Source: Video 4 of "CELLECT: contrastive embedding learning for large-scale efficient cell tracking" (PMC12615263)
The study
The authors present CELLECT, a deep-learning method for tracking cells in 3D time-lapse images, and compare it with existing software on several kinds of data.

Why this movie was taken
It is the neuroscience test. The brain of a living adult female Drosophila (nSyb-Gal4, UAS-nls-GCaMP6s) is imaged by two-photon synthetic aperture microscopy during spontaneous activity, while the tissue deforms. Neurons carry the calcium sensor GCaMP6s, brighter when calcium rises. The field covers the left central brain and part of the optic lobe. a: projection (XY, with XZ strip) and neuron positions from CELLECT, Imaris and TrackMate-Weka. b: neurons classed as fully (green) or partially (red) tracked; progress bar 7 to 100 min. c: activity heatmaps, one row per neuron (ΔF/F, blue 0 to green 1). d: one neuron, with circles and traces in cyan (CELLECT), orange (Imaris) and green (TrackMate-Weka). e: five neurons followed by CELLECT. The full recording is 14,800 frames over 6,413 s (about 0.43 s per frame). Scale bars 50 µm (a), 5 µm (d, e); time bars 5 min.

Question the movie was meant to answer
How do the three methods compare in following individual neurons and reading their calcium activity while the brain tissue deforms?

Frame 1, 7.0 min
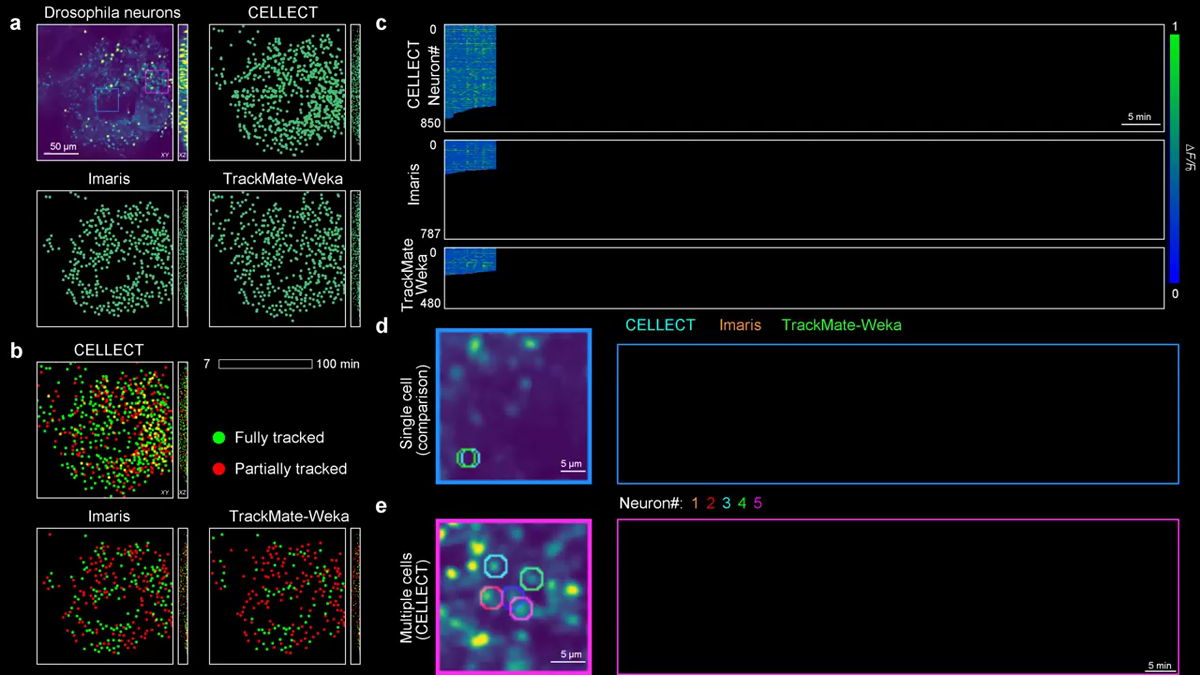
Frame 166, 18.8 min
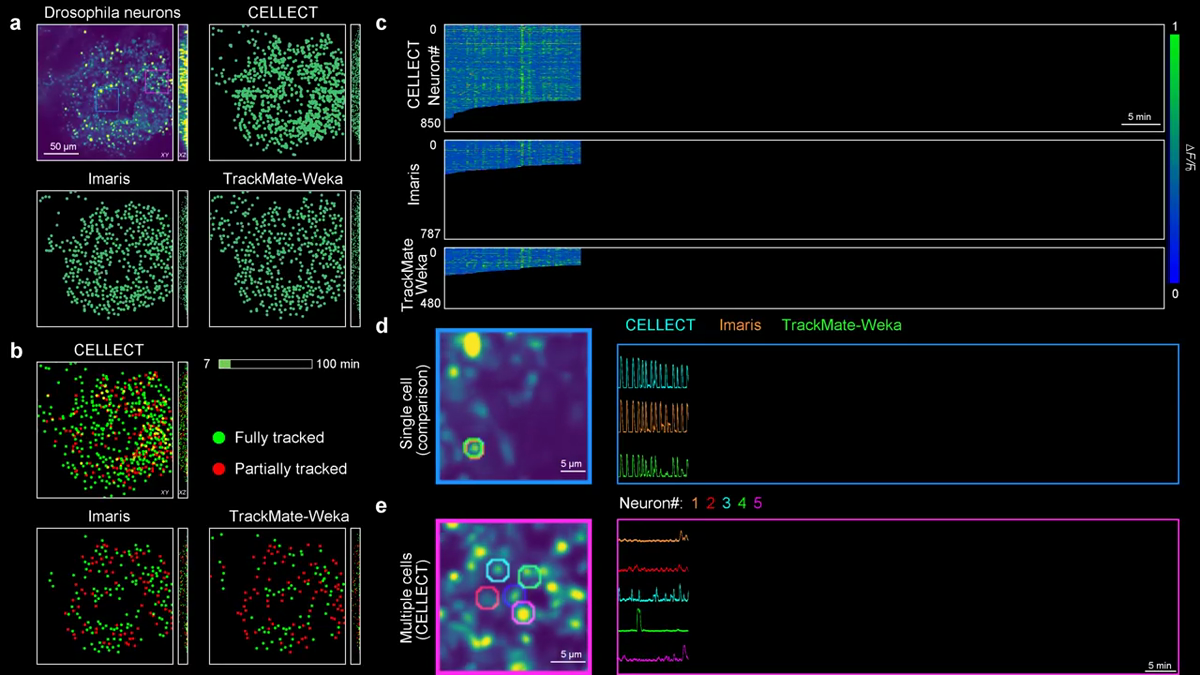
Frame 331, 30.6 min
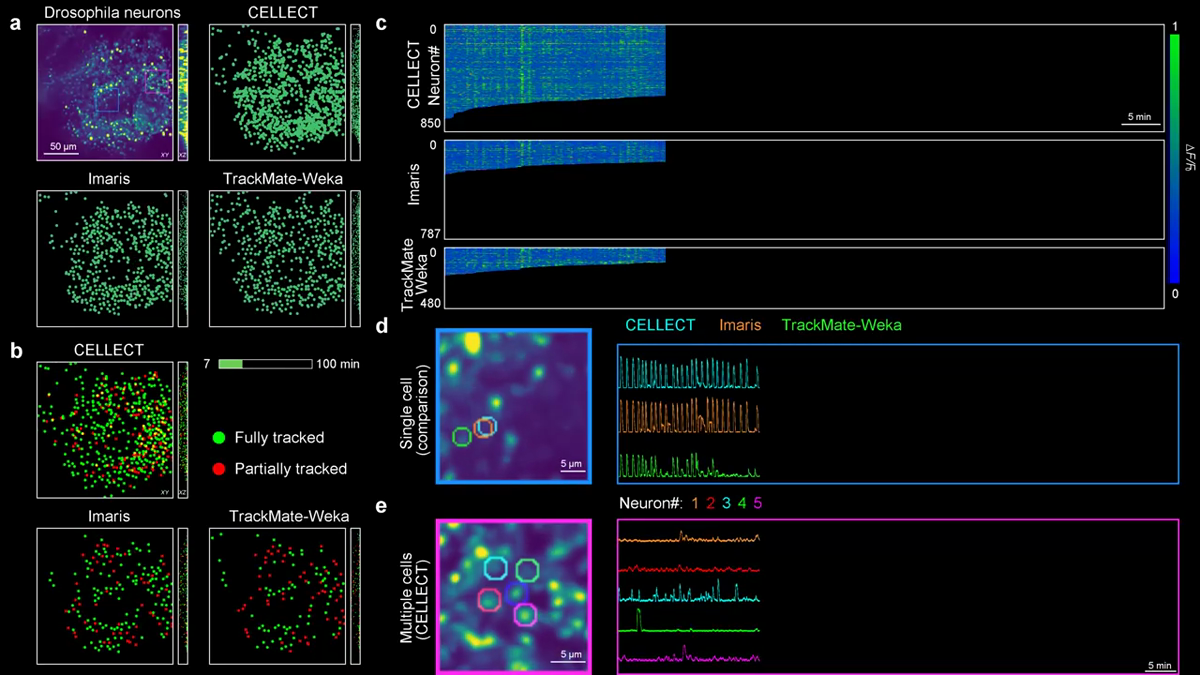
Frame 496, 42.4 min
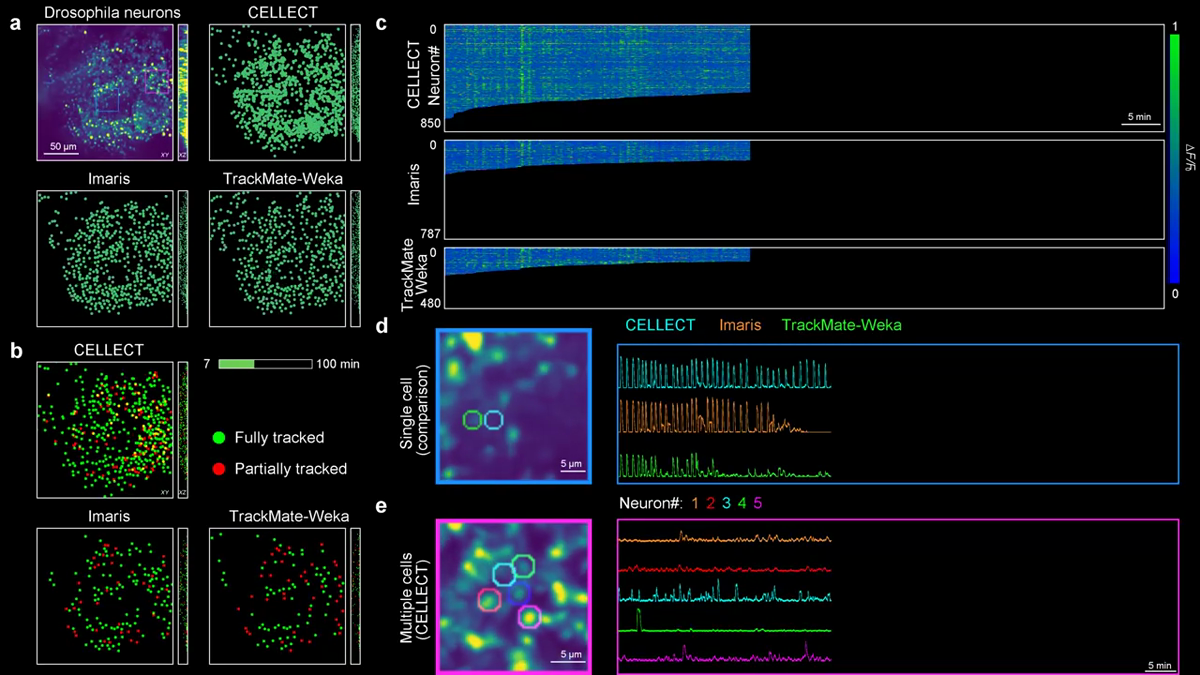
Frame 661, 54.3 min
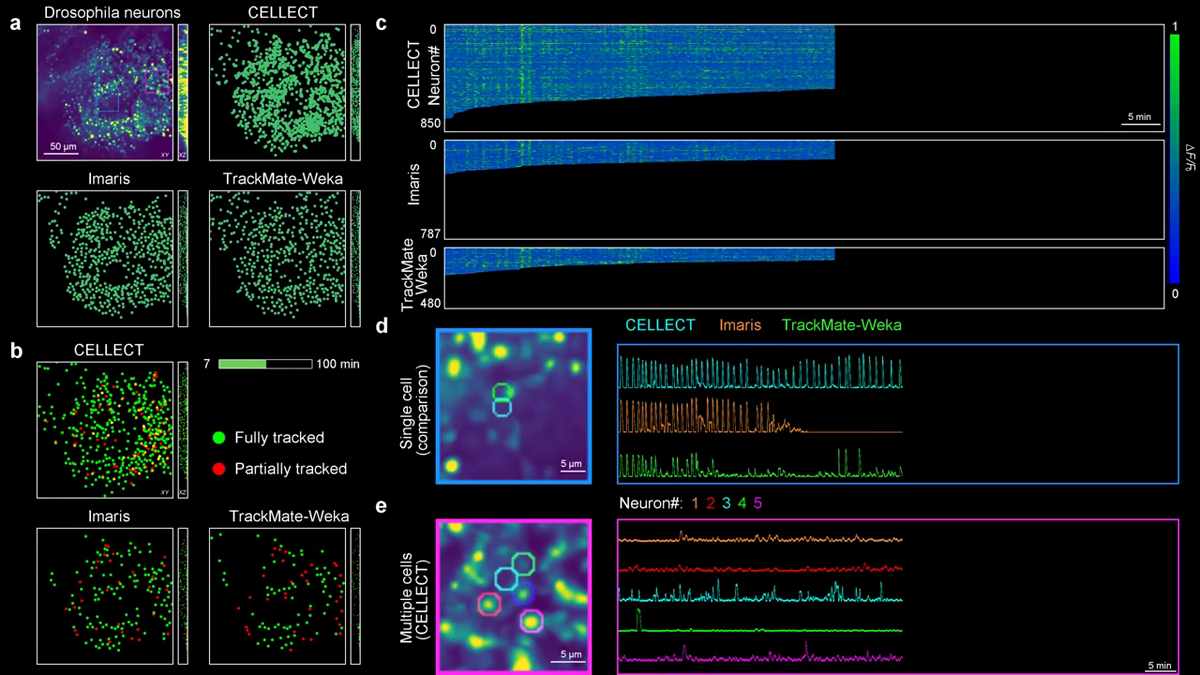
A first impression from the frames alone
One central-brain neuron bursts at about one-minute intervals for more than 90 minutes. Frames show about 84 discrete nuclear calcium surges, each returning to baseline, at first about every 50 s and later at irregular gaps of 40 s to over 2 min. GCaMP6s decays over seconds at most, so the interval reflects the cell or its circuit, not the sensor. The background mentions only 'spontaneous activity'. The five neighbours and most heatmap rows do not share the pattern. Inference: an infra-slow intrinsic oscillator, rhythmic input from a few partners, or a neuron tied to a slow body rhythm such as feeding or proboscis movement, grooming or visceral activity. The cell was chosen for display, so how common the pattern is remains unknown.

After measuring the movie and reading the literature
One fly neuron pulses about once a minute
One neuron in a surgically opened fly brain flashes with calcium about once a minute for over 90 minutes, in a loose rhythm that slows with time and is not in step with the rest of the imaged field; its cause is unknown, and the paper plots part of this trace without remarking on it in the text we read.

The cause of this activity cannot be tested here: there is one cell, one fly, no calcium-insensitive marker, no perturbation and no behaviour video. What can be tested is whether the pulses are real, and they are.

A nucleus in the central brain of an opened, living fly brightens and falls dark again about once a minute for 93 minutes. The CELLECT trace holds 83 measured surges and about one more at its right edge. In the image itself, measured without the tracker, 82 of 83 are a brightening of this nucleus, against 2 of 216 samples between surges and 0 to 7 of 83 at control positions. The median gap is 64 s, most gaps lie between 38 and 110 s, and the first and last twenty have medians of 51 and 75 s.

The timing is a loose rhythm. It is more regular than random firing with a silent period of 20 to 35 s, but a silent period of 45 s would come close (P = 0.18), although 13 of 82 gaps are shorter than that. There is no sharp period, and the 10 s trace resolution may hide close pairs.

The surges are local. In all four quarters of the movie only this nucleus follows its own surges beyond a shift-based null, though one edge site came close in the first quarter. Landmarks do not move at surges. Focus or instrument cycling is therefore unlikely, but axial motion of this cell alone is not formally excluded.

Two parts of the first reader's account change. The five cells of panel e lie elsewhere in the field, so they are not neighbours. And recurrent surging is not unique: other sites show it, one with the same 65 s median gap and, for one 16-minute window, equal regularity, though it is irregular overall and not in step. The paper's ROI 137 also pulses.

The paper plots this cell as ROI 295 in Fig. 5d: the first 55 surges match with an interval correlation of 0.98. The text, supplement and review passages read do not mention the rhythm. That match also suggests the figure's time labels are wrong.

What drives the cell is open. Proboscis movement is weakened because the proboscis was glued; tissue swelling and glucose in the saline remain possible influences. The nearest known case read is a slow, roughly 10 s rhythm in dopamine neurons; glucose-evoked DH44 oscillations are only a lead. The next test is to search the full traces for this gap distribution, then repeat in identified lines with synaptic block and body video.

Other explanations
1. Axial motion or focus cycling: about 3%. Against: only one nucleus changes, landmarks do not shift, intervals vary. Not formally excluded for this cell alone, because no calcium-insensitive marker exists.
2. Instrument or stimulus cycle: about 2%. Against: intervals run from 32 to 140 s and no other site follows; the paper states spontaneous activity.
3. Tracking or display artefact: about 2%. Against: 82 of 83 events are found without using the tracker. Imaris and TrackMate show the same early pulses. Normalisation changes heights, not events.
4. Real but random firing with a refractory time, no rhythm: about 13%. For: a 45 s dead time gives P = 0.18, and merged surges could inflate regularity. Against: 13 of 82 intervals are shorter than 45 s, and gamma fits better.
Those four make up the 20% outside the best explanation. The next three are possible causes inside it:
5. Proboscis or feeding rhythm: weakened, since UV glue was placed around the proboscis, although motor commands could persist. No body video.
6. Tissue swelling or stress: for, osmotic mismatch and deformation are stated, background rises, the rate slows. Against: pulses are fastest at the start and neighbours do not join. Untested.
7. Glucose-driven pacemaker such as DH44 neurons: a lead only. Saline held 10 mM glucose and 8 mM trehalose, and DH44 neurons oscillate in glucose. The cell's position was not matched to them.

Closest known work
Nearest: PMC5732226 (opened in part, a review): says MP1 and MV1 dopamine neurons show slow calcium oscillations without external stimuli, about 0.1 Hz (Placais 2012; original not opened). Same: ongoing slow rhythm in adult fly neurons. Differs: about 10 s period, identified cells, depends on training and feeding. What is left as new: a roughly one-minute, slowing pulse train followed for 93 min in one unidentified cell.
PMC12615263 (source, opened): same cell in Fig. 5d, rhythm not discussed in the passages read.
PMC6170445 (opened in part): DH44 neurons show calcium oscillations to sugars and amino acids; nutrient-evoked, identified cells; period not obtained.
PMC9068209 (opened in part): glucose-evoked DH44 oscillations with GCaMP6s ex vivo; frequency is in a figure I could not read, so a one-minute period there is not excluded.
PMC11778929 (opened in part): DH44 neurons fire in a burst-like way in vivo, on sub-second intervals.
PMC6395010 (opened in part): near-whole-brain imaging; 1.6 Hz oscillations and slow up/down switches in voltage.
PMC10168698 and PMC12485117 (opened, keyword only): walking-related whole-brain activity, and two-photon synthetic aperture imaging with odours; no matching passage.
All ten searches were used; absence from these is weak evidence.

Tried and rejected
First circle tracking jumped to other nuclei. The second slipped in places and found 86% of peak samples. The third used a fixed path and found 82 of 83 events.
Sharp period: periodogram peaks at 45 s (7.4) for all events and 50 s (5.4) for the first 25 are not convincing.
Synchrony with the right-edge recurrent site: zero-lag correlation 0.14, no other lag above 0.11; just below the null limit in quarter 1.
'Unique cell' claim: rejected. In six 16-minute windows a scan of panel a finds 2 to 5 sites besides this one (neighbouring sites may be one cell). The right-edge site has 67 peaks, median gap 65 s, CV 0.94 over the movie with a long silence, but in one window its CV was 0.27, as regular as this cell. Cells may merge there.
Heatmap rows: about 850 rows are squeezed into about 110 pixels, so the first reader's 'most rows do not share it' was not tested.
'Five neighbours': panel e is a different square in the field, so those cells are not neighbours.

